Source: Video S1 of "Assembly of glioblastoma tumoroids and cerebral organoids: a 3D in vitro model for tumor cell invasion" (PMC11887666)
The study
The authors fuse tumoroids grown from patients' glioblastoma tissue with cerebral organoids made from human induced pluripotent stem cells, and use these assembloids to study how tumor cells behave in brain-like tissue without blood vessels.

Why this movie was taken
It is one of a set of live recordings following tumor cells near the border between tumoroid and cerebral organoid; this one concerns a single cell. According to the matching figure, the assembloid carries tumor cells from patient SNUH-NG-65. Tumor cells were labeled with GFP by lentivirus, shown here in grayscale (bright = GFP); the organoid's own cells are unlabeled. There is one panel, and a white circle marks the cell to follow. Images were taken on a confocal high-content system at 37 °C and 5% CO2, every 30 min, as maximum projections of 50 planes; full recordings lasted 90 h, and the matching figure covers 8 h. No clock or scale bar is visible in the frames supplied, so the exact span of this clip is unsure.

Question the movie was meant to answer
How does the marked tumor cell behave over time, in its position and its shape?

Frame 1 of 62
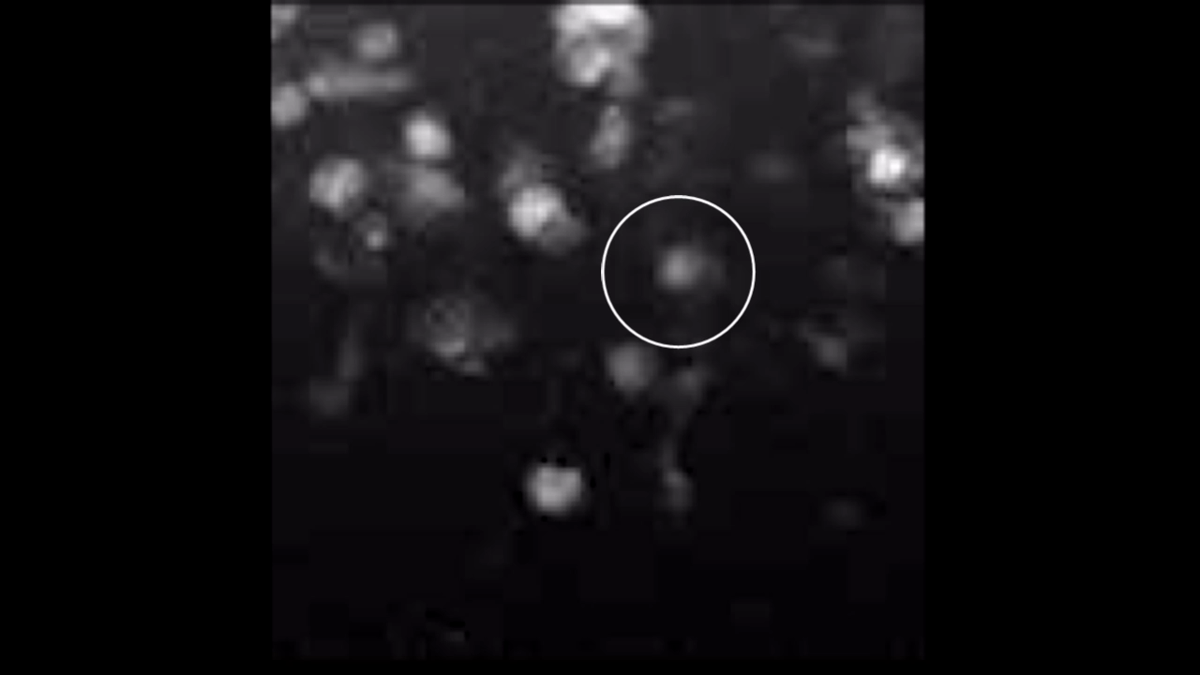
Patient-derived glioblastoma cells sit here at the border between two fused living tissues: the tumoroid they came from and a cerebral organoid of neural progenitors, neurons and glia, which carries no label and so fills the dark space between the tumor cells. GFP, integrated by lentivirus, fills each labeled tumor cell and reports its body and thicker processes. In brain tissue, glioblastoma cells typically invade singly: they extend a leading process, grip matrix and neighboring cells, then use actomyosin contraction to squeeze the soma and nucleus through tight gaps. With no vessels here to follow, any path must run through the neural tissue itself. The recording asks how one cell shifts position and shape in that setting.

At the start, tumor cells crowd one side, some in bright clusters, and thin out to a few isolated cells on the other, probably a gradient from tumoroid into organoid. Their shapes already differ: many are rounded, while a few are drawn out, including one with a thin strand near the marked cell. The marked cell is alone, small and compact, with no clear process. Its weak signal could mean low GFP expression or a deeper position, so fine protrusions may be missed. Whether it is resting, between migratory steps or rounded for another reason cannot yet be told.

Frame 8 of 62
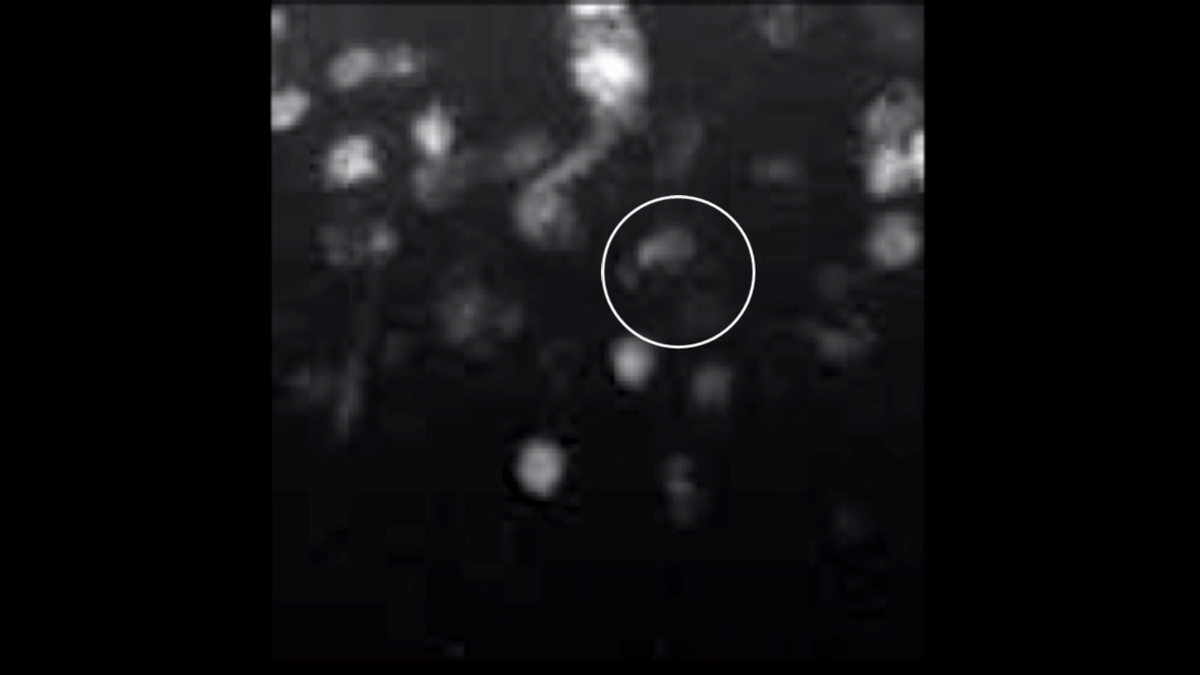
The marked tumor cell is not simply resting: it has begun to polarize. Its compact body first spreads slightly, then draws out into a short wedge, with a fainter tip curving away toward the neighboring tumor cells. The soma has shifted by less than about one body length, sideways and slightly toward the tumor-rich side, so this is not yet invasion into the sparse zone. Local actin assembly probably pushes the tip out before contraction pulls the body after it, although a change in depth could also alter the outline.

Nearby, a tumor cell at the bright cluster extends a thick process that lengthens until it meets, or overlaps in projection, a rounded tumor cell, which dims over the interval. Glioblastoma cells elsewhere join through long membrane tubes called tumor microtubes, but this could equally be a migrating cell's leading process. Meanwhile the thin strand below the marked cell is lost, leaving two separate bodies, which suggests that protrusions here are short-lived.

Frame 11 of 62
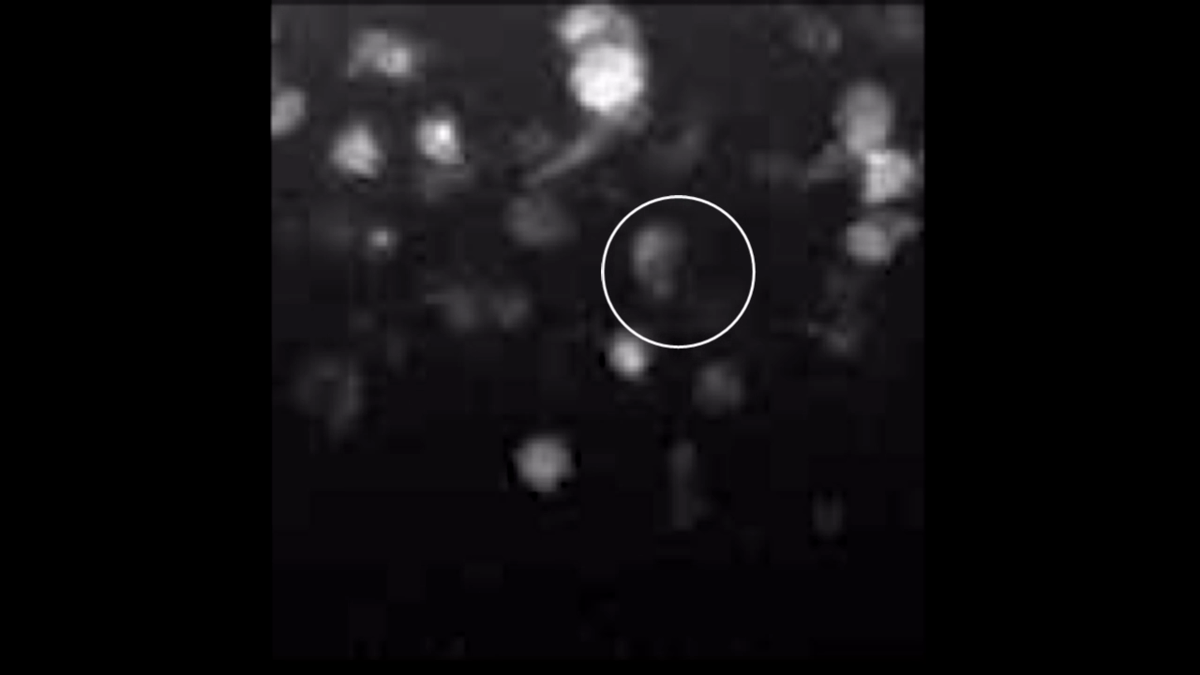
The marked tumor cell repolarizes instead of following its first tip. The faint tip that curved toward the neighboring tumor cells is gone, and the body now tapers into a short, blunt extension turned roughly a quarter turn, toward the sparser, probable organoid side. The soma barely moves, so the cell is changing its front without yet traveling. Glioblastoma cells elsewhere often try several protrusions before one gains enough grip to pull the nucleus along. Here the actin-driven front has probably withdrawn and re-formed, though the dimmer, softer outline could also mean the cell tilted or shifted in depth.

The thick process from the bright cluster now tapers to a free end, with a gap separating it from the rounded cell, which has dimmed further. That weakens the case for a stable tumor microtube and favors a brief contact or mere overlap. At the tumor-cell group on the far side, short side extensions appear, so shape change is widespread rather than peculiar to the marked cell.

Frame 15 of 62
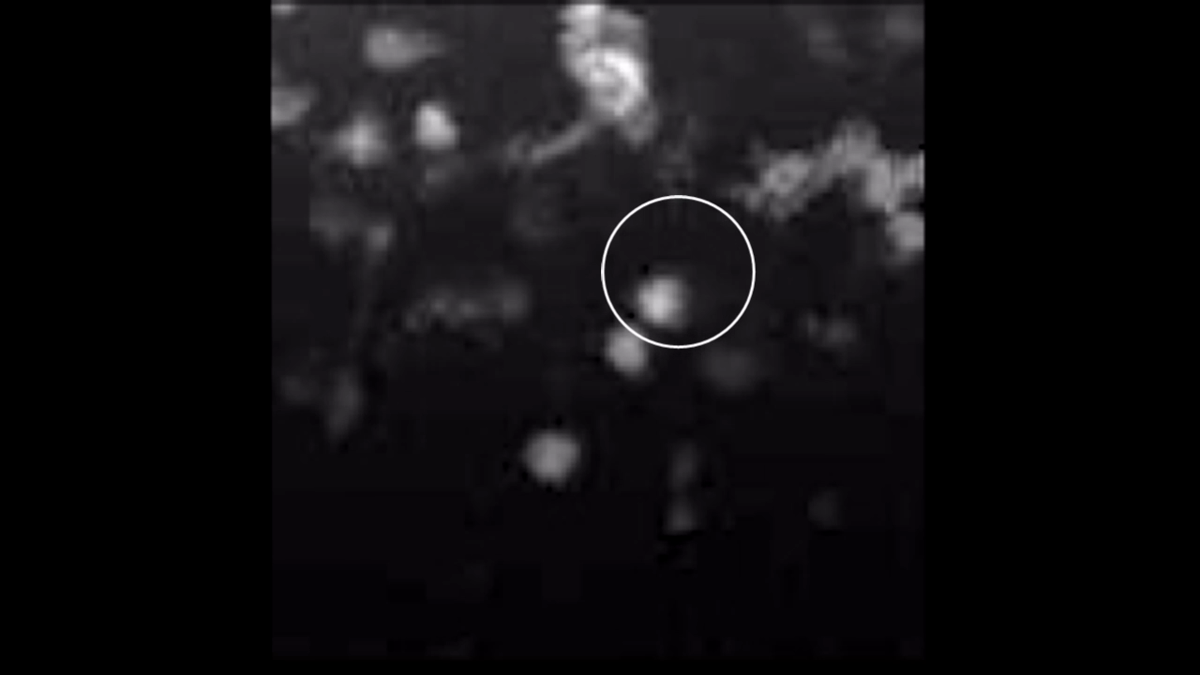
The marked tumor cell takes its first clear step: its soma advances about one body length toward the sparser, probable organoid side and comes to rest where its blunt extension had pointed. The extension is no longer visible, and the cell is now compact, round and almost touching the small tumor cell ahead. This fits a stepwise cycle in which the front grips and actomyosin contraction then pulls the nucleus and rear forward. Its summed GFP signal rises by roughly two thirds while its outline shrinks only slightly, so gathering of the cytoplasm alone explains the brightening poorly; the cell has probably moved to a shallower, better-imaged depth, or a different cell could have risen into its path. Rounding before division is also possible, but no division is visible.

At the far-side group, rounded tumor cells give way to a long, irregular chain reaching toward the marked cell. A soma now lies along the path of the earlier faint side extension, suggesting that a cell moved in behind it. The process from the bright cluster persists and its tip reaches slightly farther, so it outlasts the marked cell's protrusions.

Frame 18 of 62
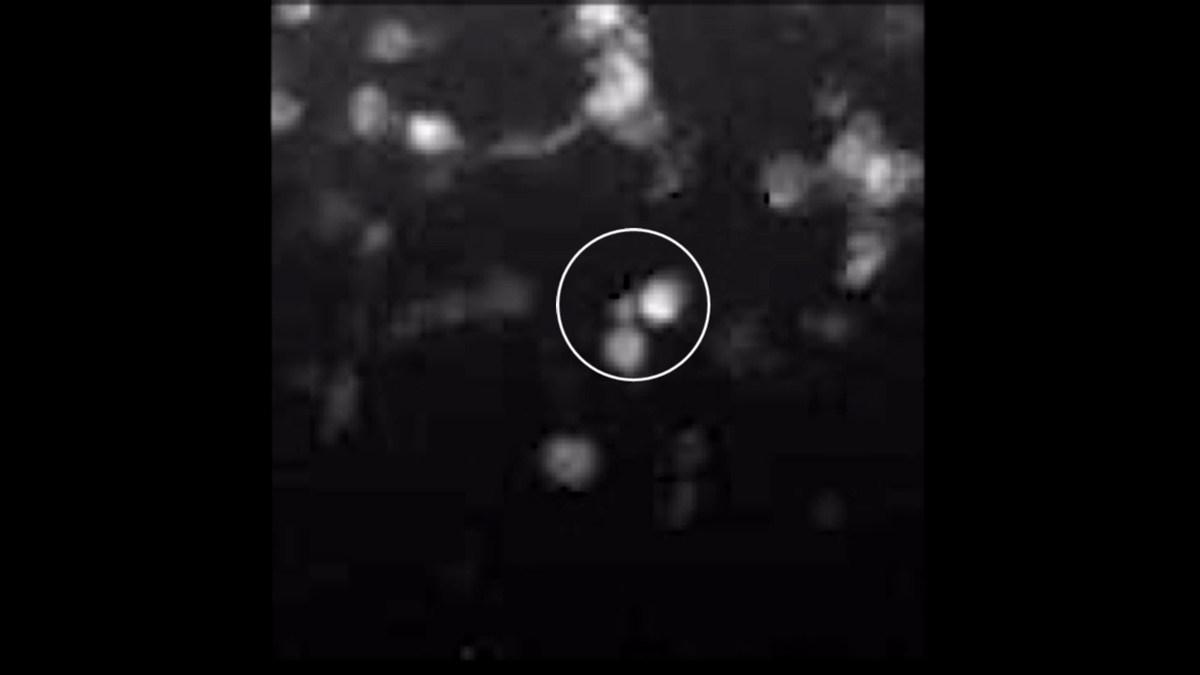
The marked tumor cell pauses after its step: its soma stays in place, rounded and brighter, beside the small tumor cell ahead. A small, dim lobe now lies against both bodies, where nothing was visible before. The marked cell is probably pushing out a bleb or new protrusion to probe for its next path, but the lobe could belong to the neighbor or to a third cell rising into view. It is far too small for an equal daughter, so division remains unsupported. The circle now encloses both cells, so I follow the brighter one with some caution.

The process from the bright cluster is longer and thinner, and the bright tumor cell opposite now tapers toward it, leaving only a small or dim gap. The process is thus still exploring, though a stable link is not shown. In the far-side group, the chain's leading cell loses its ragged front and rounds up, apparently tethered by a thin bridge, while another soma shifts toward the sparser side, so these cells move out of step.

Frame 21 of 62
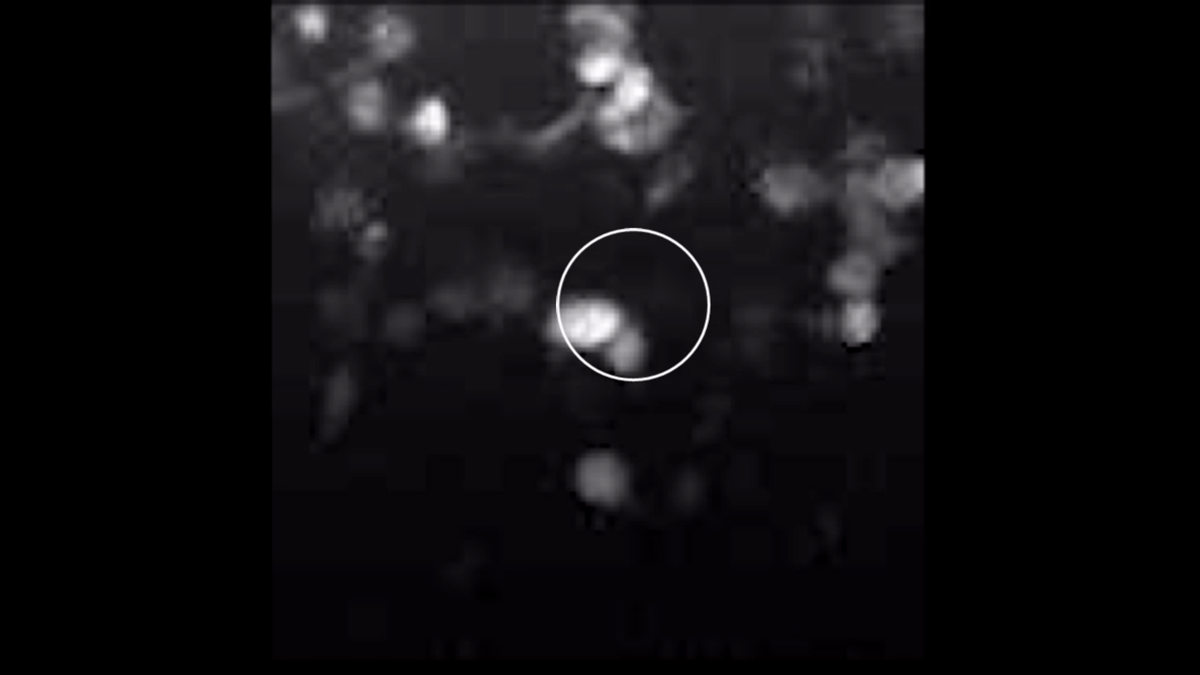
The marked tumor cell takes a second, faster step, passing its small neighbor to settle on that cell's other side. If I have followed the right cell, its soma crosses about one and a half body widths, mostly sideways along the border rather than deeper into the sparse zone. The neighbor barely moves, so tissue drift cannot explain the jump. The dim lobe lay along this route and is now gone, favoring a leading bleb or process of the marked cell into which actomyosin contraction drove the soma. Yet the outline and the summed GFP signal both more than double within this one interval, which a step alone does not explain. The cell may have risen from a poorly imaged depth, or a larger, brighter tumor cell may have come into view here or overlapped it. Early division is a weaker possibility, because no separate daughters are visible.

The bright cluster's process fades at its tip, and the cell opposite loses its taper, so contact there remains unproven. In the far-side group, tumor-cell bodies now reach farther toward the sparse zone, while the chain's leading cell stays nearly in place but becomes irregular again.

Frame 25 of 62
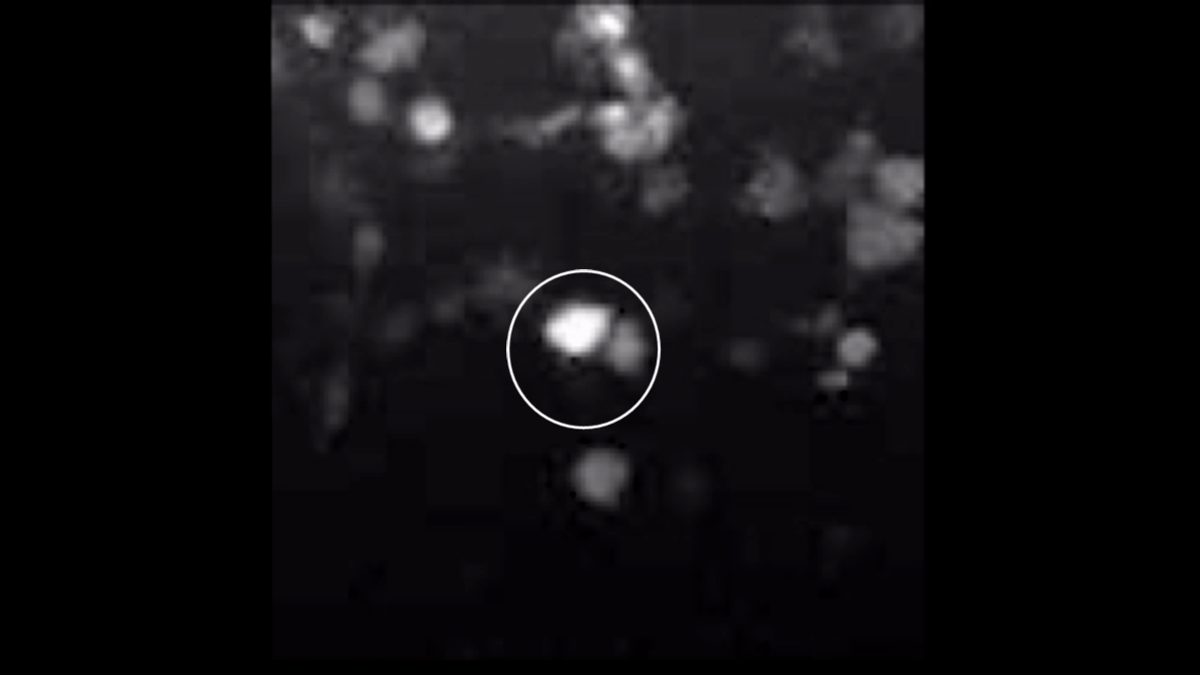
The marked tumor cell pauses again after its second step and gathers into a single dense body. Its soma shifts by only a fraction of a body width, while the uneven interior gives way to uniform, very bright GFP and a narrow dark gap opens beside the still-stationary neighbor. A blunt corner now points along the border past that neighbor. The cell has probably contracted its cortex and drawn in its rear before choosing a new front. The single outline weakens the case for division, but the body keeps nearly all the extra size and signal it had just gained, so a larger cell, or two overlapping cells hidden by near-saturated signal, remains possible.

In the far-side group, the chain breaks. Its former leading cell, nearest the marked cell, stays almost in place and becomes ragged and dimmer. The deepest cell rounds up and moves roughly half a body length toward the sparse zone, becoming the group's new leader, while the cells behind gather into a broad mass. Small GFP-positive pieces beside this new leader may be blebs or parts of thin processes. The bright cluster stretches into a column, and its supposed process now looks separated from it, so that structure may instead be a slender, independent cell or one joined by an unresolved neck.

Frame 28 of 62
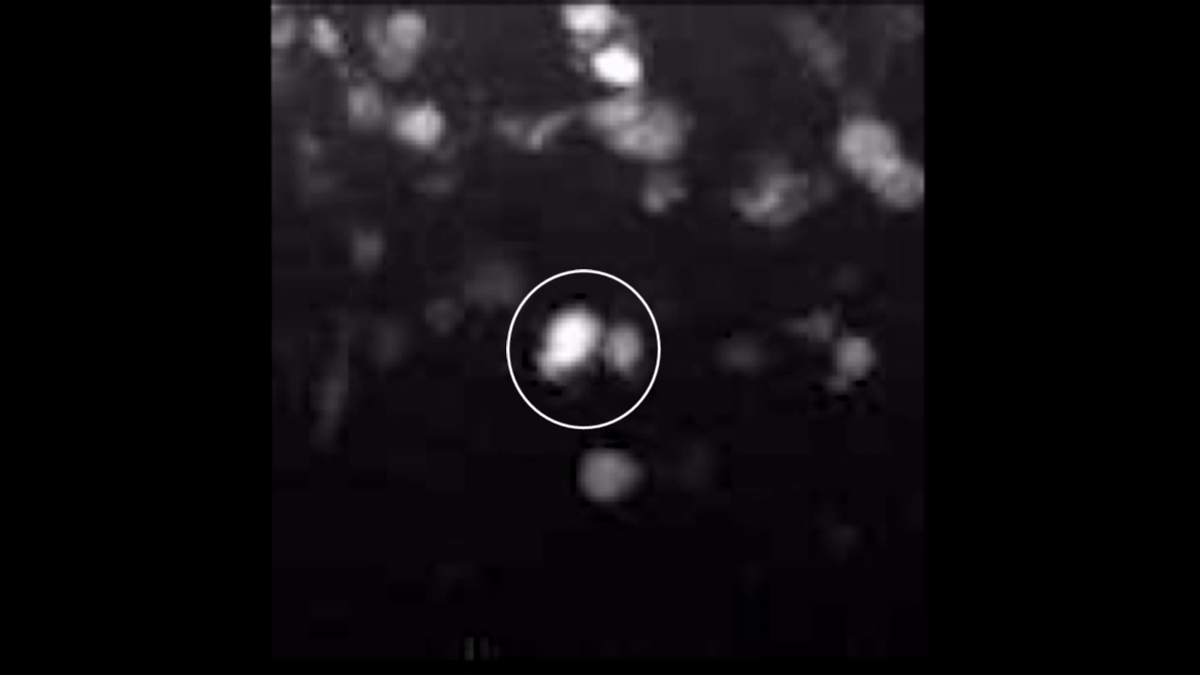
The marked tumor cell ends its pause by repolarizing again. The blunt corner beside its neighbor is gone, and the dense body now stretches obliquely into a shorter, dimmer lobe at the opposite end, pointing away from the neighbor and toward the sparser, probable organoid side. The soma barely moves and the neighbor stays put, so this is a change of front, not yet a third step. Cytoplasm is probably being pushed into a broad, actin-driven or bleb-like protrusion; a tilt of the cell could look similar. The two ends remain continuous and unequal, so division is still unsupported.

In the far-side group, the broad mass behind the leader disappears and a compact two-lobed body lies farther toward the tumor-rich side. Those cells either retreated or regrouped, or some left the imaged depth, so advance here is not one-way. The leader stays nearly in place, and one small piece now joins it as a stub, favoring a bleb or short process. The slender structure beside the bright cluster curves and nearly touches it again, leaving its identity open.

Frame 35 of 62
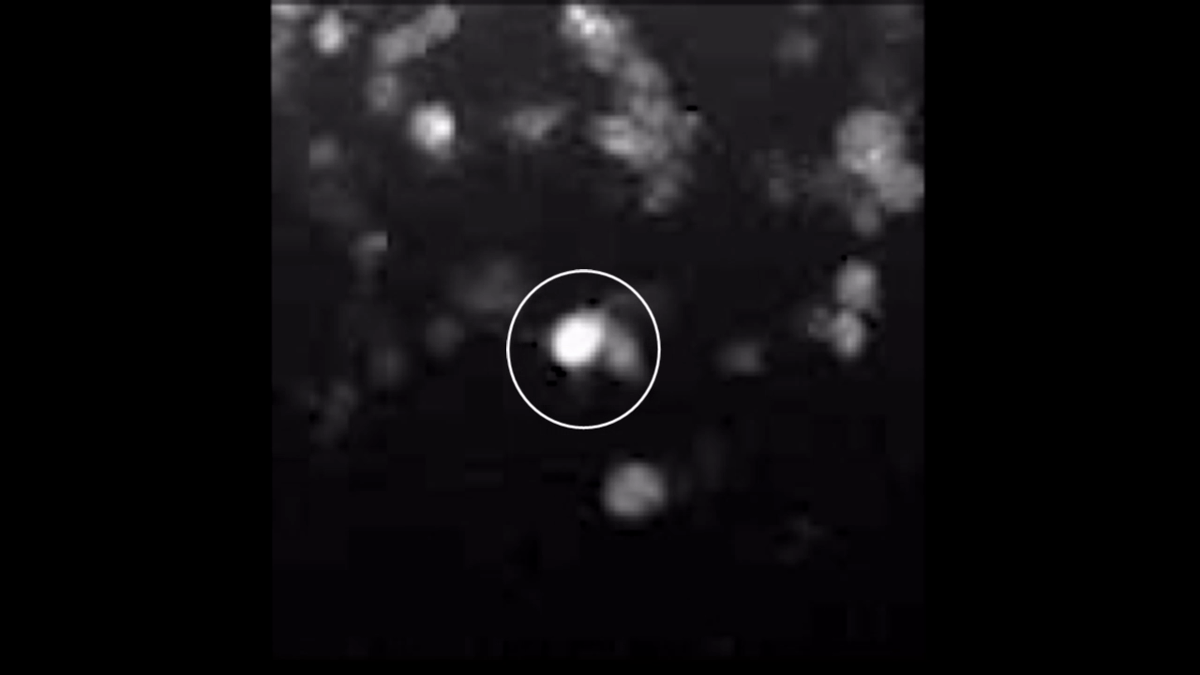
The marked tumor cell abandons its latest front: the lobe toward the sparser side withdraws, the body becomes compact and very bright, and it then turns oval along a different axis without a third step. Actomyosin contraction has probably pulled the lobe in before it gained enough grip to move the nucleus. The neighbor, until now nearly passive, elongates obliquely and closes the gap, so the two touch or overlap in projection. Their contact could restrain the marked cell, but that is a guess.

The isolated tumor cell ahead does travel, moving steadily about half a body width deeper and sideways. It briefly tapers at its rear, then rounds, consistent with rear retraction.

In the far-side group, the leader rounds up, then two similar bodies occupy its site. Division is possible, but a follower may have joined it, since a new lobe also protrudes from the mass behind. A ragged tumor cell between the groups fades into dim pieces, through depth change or breakdown. The slender structure shortens apart from the bright cluster, favoring an independent cell.

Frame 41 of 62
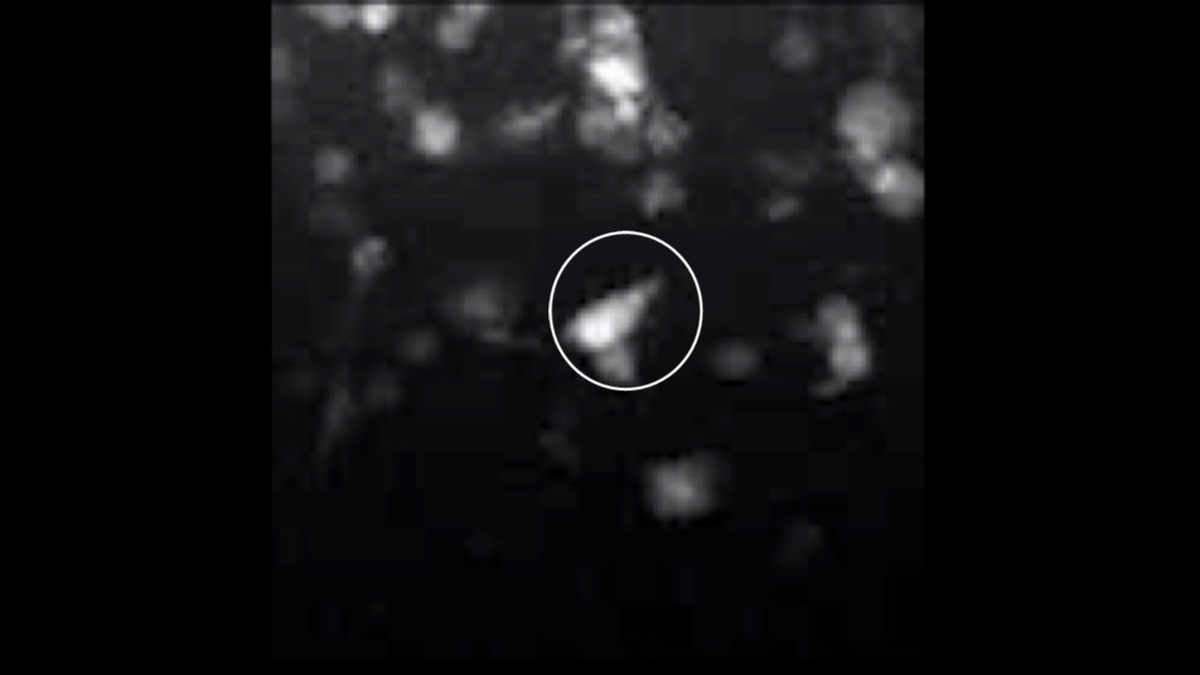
The marked tumor cell switches from a compact pause to its clearest polarized form so far, extending a long, tapered leading process. A short point emerges first, then lengthens past the neighbor, along the border and obliquely back toward the tumor-rich side. The soma follows by about half a body width while the neighbor hardly moves. Actin assembly is probably driving the process outward as cytoplasm flows into it, which also fits the less saturated GFP in the soma. The persistent contact does not prevent this advance, weakening my earlier guess that the neighbor restrains the cell.

The isolated tumor cell ahead follows the same order: it points sideways, then its body moves that way by most of its width and becomes irregular. In the far-side group, the leader's two bodies regain a continuous outline and gain a hooked process, so division looks less likely. Within the bright cluster, intense signal advances toward the organoid side, through cell movement or a depth change.

